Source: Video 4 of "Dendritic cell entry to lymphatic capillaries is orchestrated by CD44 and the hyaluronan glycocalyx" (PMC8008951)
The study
The authors ask how the sugar polymer hyaluronan is held on the surface of dendritic cells, and what part its receptor CD44 plays in their encounters with lymphatic endothelium, which carries another hyaluronan receptor, LYVE-1. They use knockout mouse cells, antibodies against CD44, and live imaging.

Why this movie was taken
It is one of the antibody treatments, to be compared with a control IgG movie. LPS-matured human monocyte-derived dendritic cells (green, CMFDA tracker dye) were preincubated for 30 min with BRIC235, an anti-CD44 antibody that blocks hyaluronan binding, then placed on a cultured layer of primary human lymphatic endothelial cells. Red is LYVE-1 on the endothelial cells, labelled with the non-blocking antibody 6A carrying DyLight 650. Single panel, spinning disc confocal, 20x objective, 37 °C. The printed clock (min:sec) runs from 00:00 to 59:45, 240 frames, about 15 s apart. Scale bar 100 µm.

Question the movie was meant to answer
How do dendritic cells treated with this antibody move and behave on the endothelial layer, and does the LYVE-1 signal change around them?

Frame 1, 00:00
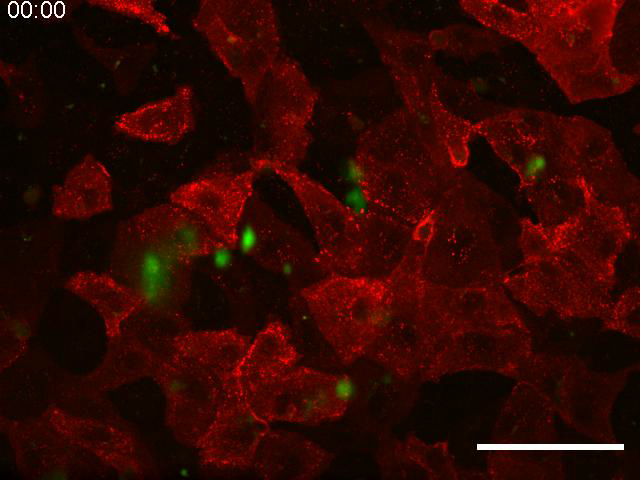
Mature dendritic cells have been placed on a layer of lymphatic endothelium, a simplified version of the surface they cross to enter lymph and travel to lymph nodes. In earlier work, hyaluronan on the dendritic cell bound endothelial LYVE-1, which gathered around the docked cell in a cup that helped it adhere and cross (PMC8393520). CD44 may anchor that hyaluronan coat. BRIC235 blocks CD44's hyaluronan-binding site, so this movie tests whether treated cells still attach, crawl and gather LYVE-1. Blocking need not strip the coat if another molecule also holds it, and only the control IgG movie can show what the antibody changed.

At the start, the endothelial cells carry very different amounts of LYVE-1, in fine puncta over their surfaces and more densely along some borders. Cells with little LYVE-1 and true gaps in the layer look alike here. The few dendritic cells are mostly compact, about 10–15 µm across, and some are blurred, so probably lie above the endothelial focal plane; contact is not yet certain. None has a LYVE-1 ring, or a LYVE-1 patch clearly brighter than the endothelium it overlies. Two small LYVE-1 loops, however, have no labelled dendritic cell inside, so a ring alone will not prove that a dendritic cell induced it.

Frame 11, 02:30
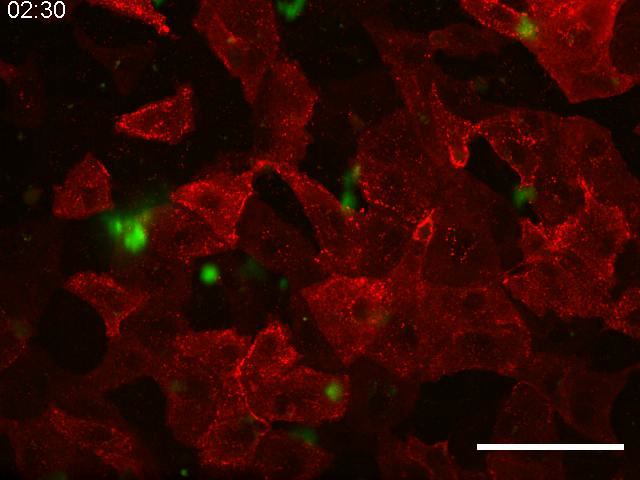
Several BRIC235-treated dendritic cells are now moving and changing shape, so blocking CD44's hyaluronan-binding site has not abolished motility. They take different directions over a still layer, which argues against simple drift; actin-driven crawling is the likely cause, although loosely held cells could also be nudged by the medium. A cluster, probably of two or more cells, throws out irregular extensions, then shifts about 30 µm between 01:15 and 02:00. A rounder neighbour travels about 15 µm onto an area with little LYVE-1, and another cell moves about 25 µm along an endothelial edge. One cell fades as it blurs, so it has probably left the focal plane; whether above or below the endothelium is unclear. Two more cells come into view near the edges of the field.

LYVE-1 stays largely in place, with no convincing ring around these cells. The two empty loops persist unchanged, suggesting pre-existing endothelial structures. Brief, shifting contacts may give little time for LYVE-1 to gather, but this interval cannot attribute that to the antibody.

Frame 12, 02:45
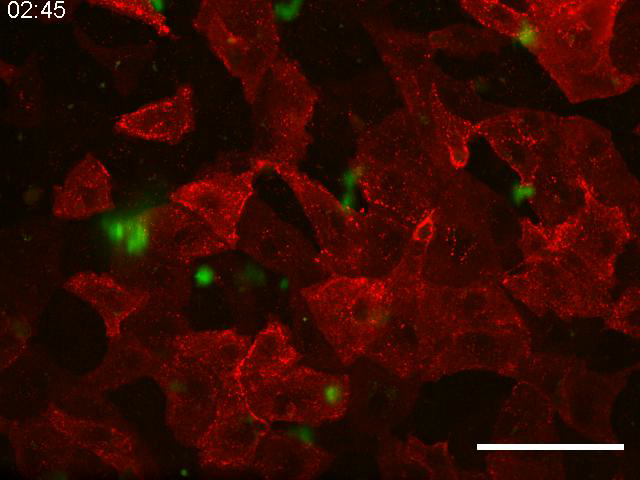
The dendritic cells keep remodelling their shape faster than they travel, as expected of amoeboid cells probing a surface through rapid actin turnover. Within 15 seconds the cluster goes from one dominant bright body with a smaller neighbour to two elongated lobes of more equal brightness, with little net displacement. This could be cell bodies stretching or shifting in depth, since the cluster is partly out of focus. The rounder cell on the LYVE-1-poor area moves only about 3 µm, while a small labelled body nearby barely shifts, which again argues against bulk flow. The cell at the endothelial edge changes from compact to lobed without leaving its place, so it is probably attached and exploring that edge.

LYVE-1 does not visibly gather beneath or around any of these cells, and the empty loops persist. With CD44's hyaluronan-binding site blocked, the cells still change shape, but so short an interval says little about adhesion strength or LYVE-1 recruitment.

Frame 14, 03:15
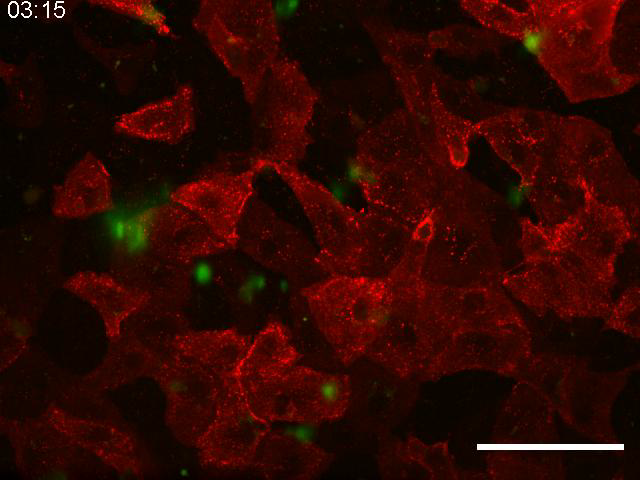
The dendritic cells are probing in depth as well as sideways, as amoeboid cells do when they flatten, lift or reach beneath a neighbour. An elongated cell spanning a narrow LYVE-1-poor space separates into two faint patches on opposite sides of it over 30 seconds, and a lobed cell at another endothelial margin fades and blurs. Meanwhile, a faint cell in the LYVE-1-poor area sharpens into two lobes. Because these changes are opposite while the endothelium stays in focus, the cells are probably changing height or thickness individually. Fading at a margin could mean early passage beneath the endothelium, but lifting off or thinning fits equally well.

The cluster holds its place while extending a diffuse process toward a LYVE-1-rich cell, and two peripheral cells advance about 5–10 µm along or onto LYVE-1-rich endothelium. Despite this overlap, LYVE-1 does not visibly gather around them, so contact alone has not produced a detectable ring on this timescale.

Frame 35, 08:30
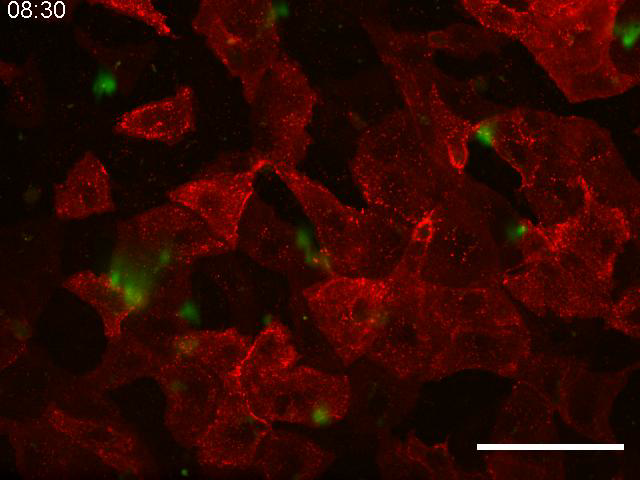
The BRIC235-treated dendritic cells have moved from local probing either to sustained crawling or to holding one place, so CD44's hyaluronan-binding site is not essential for either on this layer. One cell leaves a LYVE-1-rich endothelial cell and covers about 70 µm in five minutes, roughly 13 µm/min, reaching another endothelial margin. A second crosses a LYVE-1-poor area at about 10 µm/min, while the cluster moves about 35 µm onto a LYVE-1-rich cell. Their different paths and speeds fit active amoeboid migration.

The lobed cell that faded at a margin is sharp again. It moved about 25 µm along that margin, stopped by about 05:00 and has barely moved since, so fading alone does not mean transmigration and this cell has probably attached. The split cell traverses a LYVE-1-positive strip as two faint lobes and lengthens along the next gap. Another lobed cell reaches a LYVE-1-rich margin, then dims after crossing it. Either could be passing beneath the endothelium or simply changing height.

LYVE-1 still forms no clear ring or brighter patch at any cell. Brief contact may explain this for the travellers, but less easily for the cell that has stopped.

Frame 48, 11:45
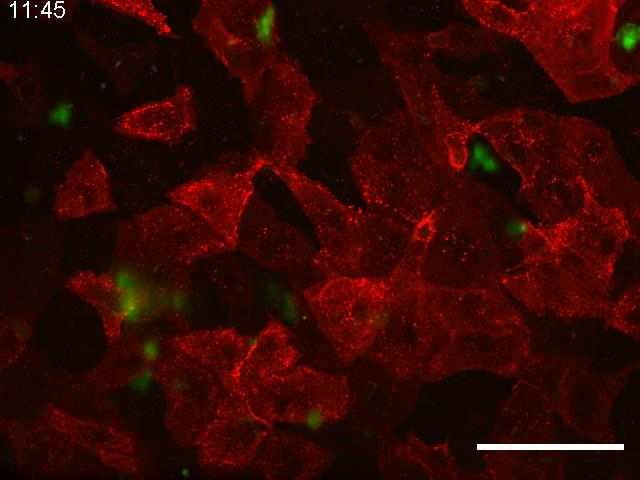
The dendritic cells now alternate between holding on and moving, so blocking CD44's hyaluronan-binding site prevents neither persistent association with this layer nor release from it. Near the cluster, one cell pauses until about 10:00, then moves most of its roughly 37 µm along a path similar to that of a second cell just ahead. Another crosses a LYVE-1-poor area in a slow phase and then a faster one of nearly 20 µm in the last minute. A cell in the gap beside an empty loop leaves a LYVE-1-rich border, returns by 10:45, then re-enters as separate lobes, which suggests repeated probing. The split cell fades, sharpens at 10:00 and blurs again, which favours changes in height over one-way transmigration, without excluding it.

The cluster stays put for the full three minutes. So does the cell that stopped at an endothelial margin, now in place for about seven minutes, which by 10:00 touches the LYVE-1-rich edge with a small tip. LYVE-1 still forms no clear ring and does not brighten there. This weakens the earlier idea that brief contact alone explains the absence, but weak adhesion, distance above the layer or absent LYVE-1 engagement remain possible.

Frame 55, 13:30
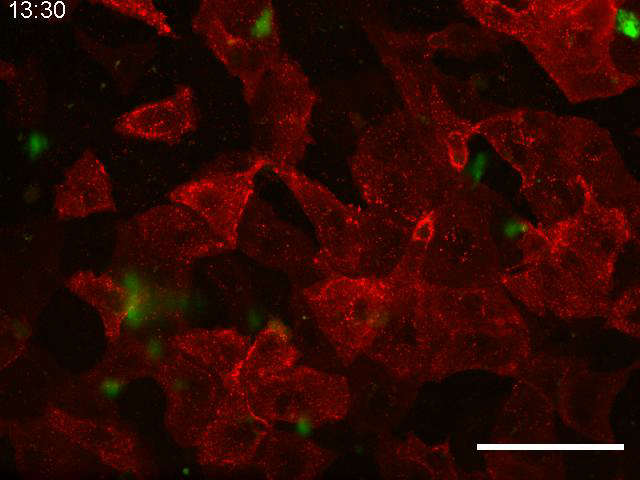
The dendritic cells now divide between two behaviours, steady crawling and extending from a fixed site, so blocking CD44's hyaluronan-binding site leaves both protrusion and anchorage possible. One cell crosses the LYVE-1-poor area for about 27 µm at a fairly even 15 µm/min. Of the two cells beside the cluster, the leader crawls about 20 µm to the edge of another LYVE-1-poor space, while the follower stays and dims, so they are not moving as a unit.

The cluster keeps its main body on the LYVE-1-rich cell while a lobed process lengthens by roughly 13 µm until 13:15. The process then fades within 15 seconds, by retracting or leaving focus.

The split cell's two lobes advance together by about 17–24 µm, one reaching the tip of a LYVE-1-rich cell by 13:00. The two signals overlap there, but LYVE-1 does not clearly brighten or form a ring, so this could be simple superposition rather than receptor recruitment. Cells that stay at other margins still gather no clear ring.

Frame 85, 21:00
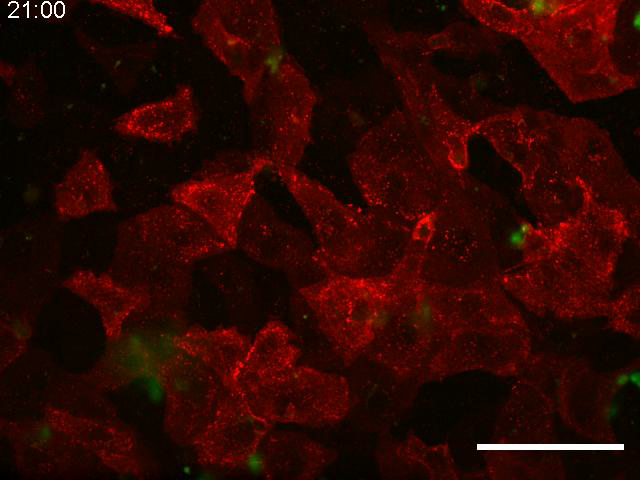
The BRIC235-treated dendritic cells keep crawling from one endothelial cell to the next, so blocking CD44's hyaluronan-binding site still permits sustained migration. The cell from the gap beside the upper empty loop ends about 100 µm away, having slowed beside the second loop from 16:00 to 17:15, then crawled on at roughly 20 µm/min before blurring over LYVE-1-positive endothelium. Neither loop changes as it passes, which supports their being pre-existing structures.

The cluster's compact body slides off its LYVE-1-rich cell from 14:45 and is gone by about 17:15, as the mass spreads diffusely toward the follower, until the two can no longer be told apart. It leaves no obvious LYVE-1 patch or depletion behind, so any receptor engagement was either weak or left no lasting change. The leader, meanwhile, travels about 55 µm away.

One cell stays at an endothelial margin while its signal shrinks to a spot by 17:15, reappears at 19:00, dims again and recovers by 21:00. It probably kept a small foothold while its body moved in and out of focus. The foothold's small overlap with LYVE-1 could be superposition, and still no clear ring forms around any cell.

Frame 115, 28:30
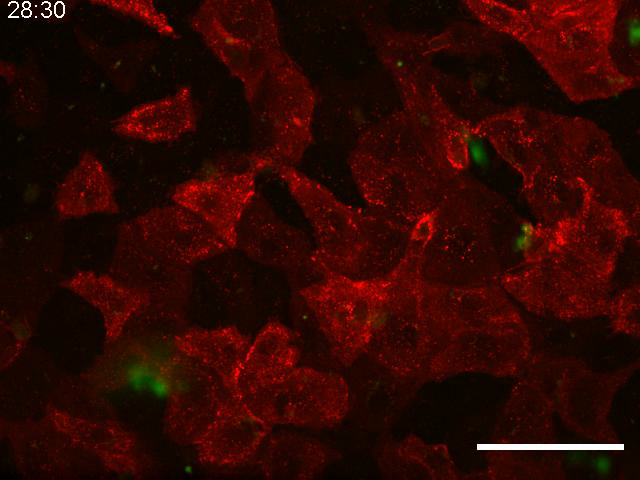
The BRIC235-treated dendritic cells still combine long crawls with a persistent foothold, so they show no general failure to hold on or let go. One cell leaves the LYVE-1-rich endothelium and crosses a LYVE-1-poor area, covering about 25 µm from 22:15 to 23:30. It slows at the next margin, then passes the narrow LYVE-1-positive bridge beside the upper empty loop between 26:00 and 27:15. It emerges blurred in the gap and is brighter by 28:30. It may have squeezed under the bridge or climbed over it; the loop itself keeps its shape and intensity.

Another cell, which had lingered on a LYVE-1-positive strip, leaves it and crosses a LYVE-1-poor area to the next LYVE-1-rich cell, about 85 µm at 11 µm/min, blurring as it arrives. The cell that blurred over endothelium at 21:00 probably reappears by 22:00 and crawls out of the field by about 27:00, which argues against its having been trapped beneath the layer.

A further cell stays at its endothelial margin throughout, its body swinging around a small spot overlapping LYVE-1. This supports the foothold idea, and the spot could be a local LYVE-1 contact or simple superposition. No ring forms there, nor around the cluster, which stays put and regains two distinct lobes.

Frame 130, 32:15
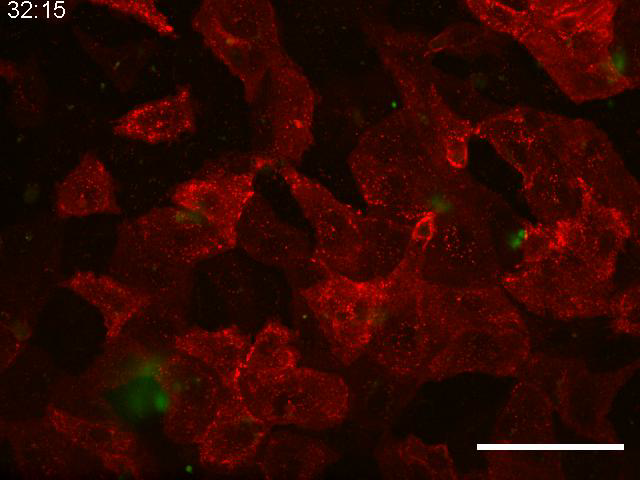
The BRIC235-treated dendritic cells still switch between endothelial cells while others keep their places. The cell in the gap beside the upper empty loop reaches its lower margin and dims sharply by 29:45. It then moves blurred across weakly LYVE-1-positive endothelium, covering about 40 µm between 29:00 and 31:30 before slowing beside the second loop. Continued travel argues that fading at the margin was not detachment, but crawling over or under the endothelium would look the same.

The cell that had crossed the LYVE-1-poor area sharpens again on the LYVE-1-rich endothelial cell at its far side and crosses it more slowly, about 25 µm from 29:00 to 32:15. The signals overlap most around 30:30–31:00, then separate as it moves on without leaving a clear LYVE-1 ring, so superposition explains this best.

The foothold cell still pivots around its spot, and from about 31:30 LYVE-1 there begins to brighten, by roughly a quarter to a third by 32:15. After nearly half an hour of contact, this is the first hint that a dendritic cell is gathering the receptor. The cluster's blurred signal broadens over the neighbouring LYVE-1-poor space, perhaps by spreading or by changing height.

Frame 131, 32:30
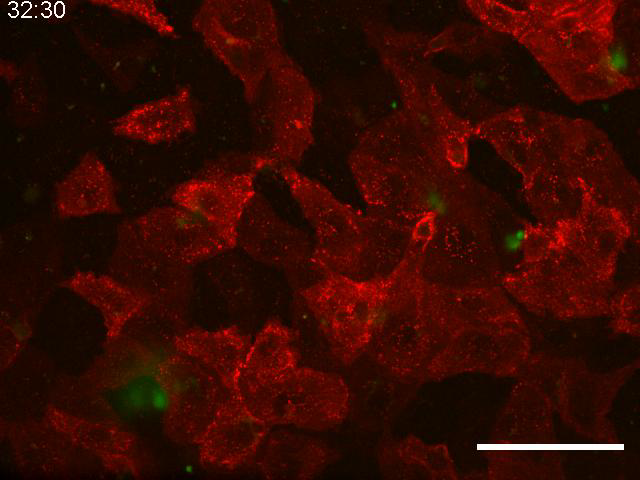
Over these 15 seconds the BRIC235-treated dendritic cells mostly reshape in place, which suggests that their actin cortex keeps remodelling even when they are not travelling. The foothold cell's body broadens into a larger blurred lobe beside its compact one, while its LYVE-1-rich spot stays on the endothelial margin, again consistent with a body moving around a local attachment. The cell beside the second empty loop stretches and shifts only about 4–5 µm, so it is still in its slow phase. A faint cell over a LYVE-1-rich endothelial border separates into two weak patches, by stretching or by part of it changing height.

The cluster keeps its two bodies in place while its diffuse extension weakens slightly, too small a change to call retraction. LYVE-1 at the foothold stays at its newly raised level; any gain within 15 seconds is too small to separate from a slight brightening of the whole field. It forms no ring at any contact, and the loop keeps its shape beside the slow cell. This brief interval therefore neither strengthens nor weakens the case for recruitment, and shows no passage through the layer.

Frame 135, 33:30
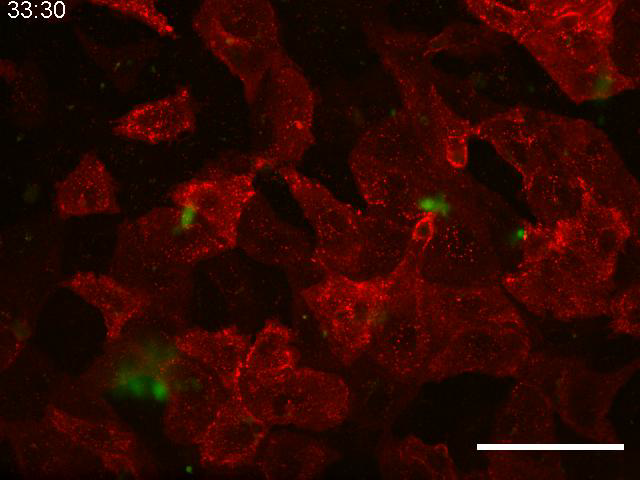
The BRIC235-treated dendritic cells continue to change shape and height individually, and one contact gathers more LYVE-1. The foothold cell's blurred body fades by 33:00, leaving a compact lobe about 5 µm from a LYVE-1-rich spot that is now about half as bright again as before 31:30. The signals sit side by side, so this is more than superposition, and local receptor accumulation is the likeliest reading. The faint cell over a LYVE-1-rich endothelial border gathers its two patches into one sharp body about 15 µm long by 33:15, which supports one stretched cell contracting or coming into focus. The slow cell beside the second loop brightens into lobes at the loop's tip with little travel.

Another cell crawls about 20 µm across LYVE-1-rich endothelium, mostly before 33:15, then dims near the margin. The cluster's main mass flattens into smaller lobes as it shifts slightly toward its diffuse extension.

LYVE-1 forms no new ring. A short bright fold does appear on an endothelial edge with no labelled dendritic cell beside it, probably local membrane ruffling, so LYVE-1 can brighten without one.

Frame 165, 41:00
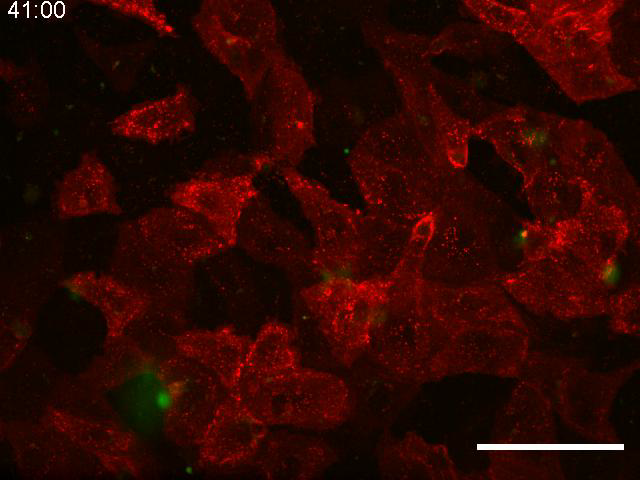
The BRIC235-treated dendritic cells still travel well, but LYVE-1 is now raised where two of them hold on. The foothold's spot stays intensely LYVE-1-rich. Beside the cluster's compact body, where a thin process already reached onto the endothelium, a second LYVE-1 patch appears by 37:15–38:30 and grows to about 8 µm across by 41:00. It is not dye spill-over, because the brightest dendritic cell bodies add nothing to the LYVE-1 signal. These are probably small receptor accumulations, although labelled antibody taken up by the dendritic cell could look similar. Neither is a ring, but in the companion control IgG movie LYVE-1 also gathers as a cap or patch at one side of the cell.

The cluster's blurred signal now spreads over the LYVE-1-poor space and fades smoothly across its borders, so it is probably out of focus rather than filling the space.

Around it, the cell beside the second loop lingers until about 36:00, then crawls at roughly 20 µm/min before slowing at a LYVE-1-rich border. Another speeds up after 36:00, covering about 90 µm in all, and a third crosses a gap between endothelial cells. These travellers leave no clear LYVE-1 trail.

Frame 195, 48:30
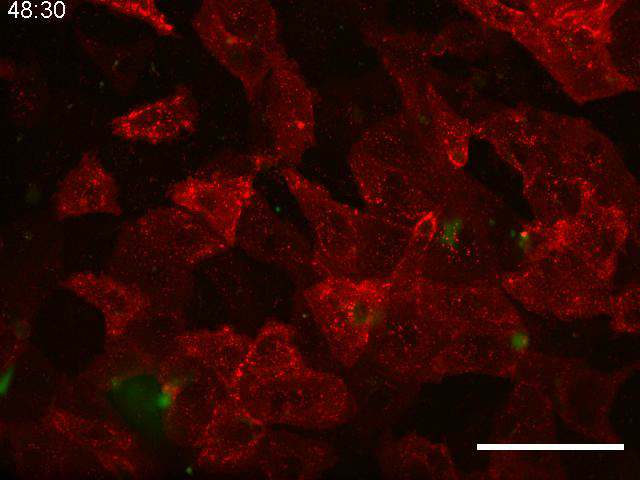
The BRIC235-treated dendritic cells continue both to travel and to hold on, and the LYVE-1 signal beside the cluster now looks stable. The patch stays against the cluster's compact body at nearly the same size, overlapped by a thin process of the cluster, while the blurred signal over the LYVE-1-poor space changes little. The foothold cell's LYVE-1-rich spot also stays as its body shifts around it. This durability makes chance ruffling less likely, but it could still be local receptor accumulation or labelled antibody taken up by the dendritic cell.

Elsewhere, one cell crosses the gap beside the upper empty loop, pauses from 44:45 to 46:00, then moves on toward the second loop. Another leaves LYVE-1-rich endothelium at about 10 µm/min, and a third crosses a LYVE-1-poor space to the field edge. All three head broadly the same way, as does a small labelled fragment, so gentle flow may bias them. However, the cell that had crawled from the second loop settles on a LYVE-1-rich endothelial cell and changes shape there for about six minutes before fading, so cells can hold against any such flow. LYVE-1 does not brighten beneath it, and none of these cells gathers a clear ring.

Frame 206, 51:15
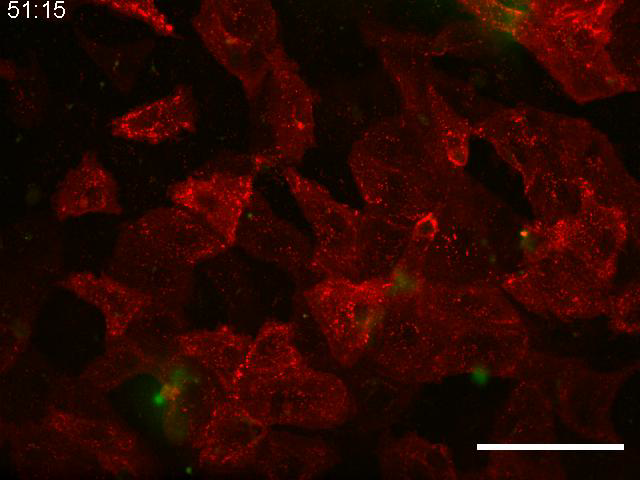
The cluster beside the LYVE-1 patch redistributes its mass around a fixed contact. Its blurred signal fades from the LYVE-1-poor space mainly between 49:45 and 50:45, while diffuse labelled material appears over LYVE-1-positive endothelium on the patch's other side. The patch and compact body stay nearly put, which fits a local attachment, although a shift in depth or labelled antibody held in a stationary cell remains possible. The foothold cell also keeps its LYVE-1-rich spot while its body dims.

Two travellers still crawl. One descends about 45 µm from the second loop, sharpening at 50:00–50:45 before blurring, and leaves nearby LYVE-1 puncta in place. The other covers about 35 µm into a LYVE-1-poor space. A labelled fragment drifts about 20 µm roughly the same way, so flow may still bias them.

The second loop has slowly widened with no dendritic cell inside, so it can remodel. By 51:15 a large blurred dendritic cell, or group, appears over LYVE-1-rich endothelium; this overlap is too new to indicate recruitment.

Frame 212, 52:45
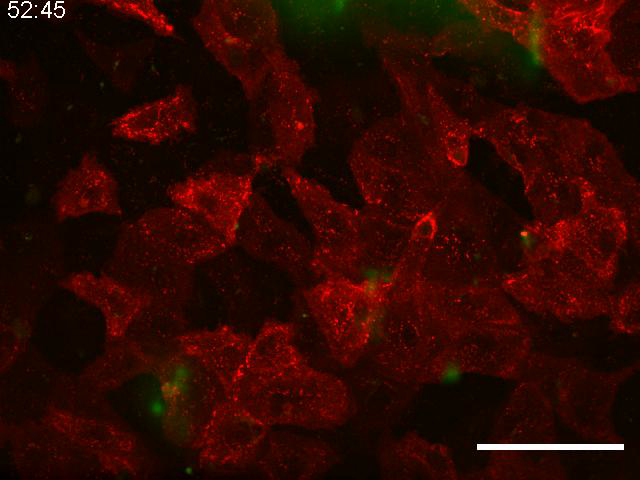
A large group of BRIC235-treated dendritic cells is probably arriving above the layer. Its diffuse signal comes to span over 150 µm, too wide for one cell even allowing for out-of-focus glow. One elongated part sharpens beside the LYVE-1-rich endothelium by 51:30, then shifts about 25 µm onto its margin by 52:45. LYVE-1 puncta there show no clear rearrangement, so the new overlap is best read as superposition.

Two crawling cells head the opposite way. The one below the second loop moves nearly 20 µm onto LYVE-1-rich endothelium, and the other covers a similar distance along the edge of a LYVE-1-poor space, faster after 52:15. These opposing directions weaken a common flow as the explanation.

In the cluster, the compact body slips about 6 µm while the LYVE-1 patch stays, so the two are not rigidly joined. A lower lobe sharpens around 51:45–52:00, then blurs. The foothold cell's body draws in beside its persistent LYVE-1-rich spot. The second loop keeps its size and shape, with no dendritic cell inside.

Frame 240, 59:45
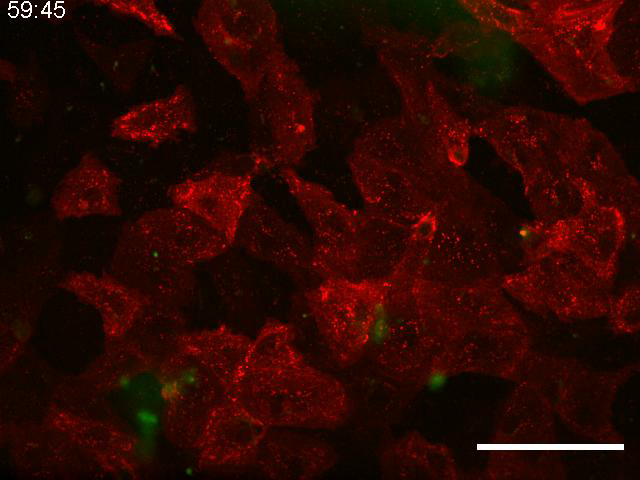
As the movie ends, the BRIC235-treated dendritic cells are mostly lingering and reshaping. The cell below the second loop shifts only about 8 µm and sharpens by 54:00, then creeps a little further along a LYVE-1-rich margin until 59:45, blurring at the end. It overlaps LYVE-1 puncta for minutes without brightening them or gathering a ring. The other traveller advances about 12 µm by 54:00, then holds at the edge of the LYVE-1-poor space. A labelled fragment drifts about 58 µm at a steady pace, so gentle flow remains possible and the pausing cells probably grip the layer.

The cluster's compact body moves about 20 µm away from the LYVE-1 patch by 56:15, yet the patch stays, still overlapped by a process of the cluster. The foothold's spot persists too. Both fit local contacts that outlast movements of the cell body. The large group's nearest part withdraws from the LYVE-1-rich margin, blurred again. A LYVE-1 focus nearby brightens without an obvious dendritic cell beside it.

Blocking CD44's hyaluronan-binding site therefore leaves crawling and lasting association possible, with only two small LYVE-1 accumulations and no clear ring; whether it reduced either requires the control movie.

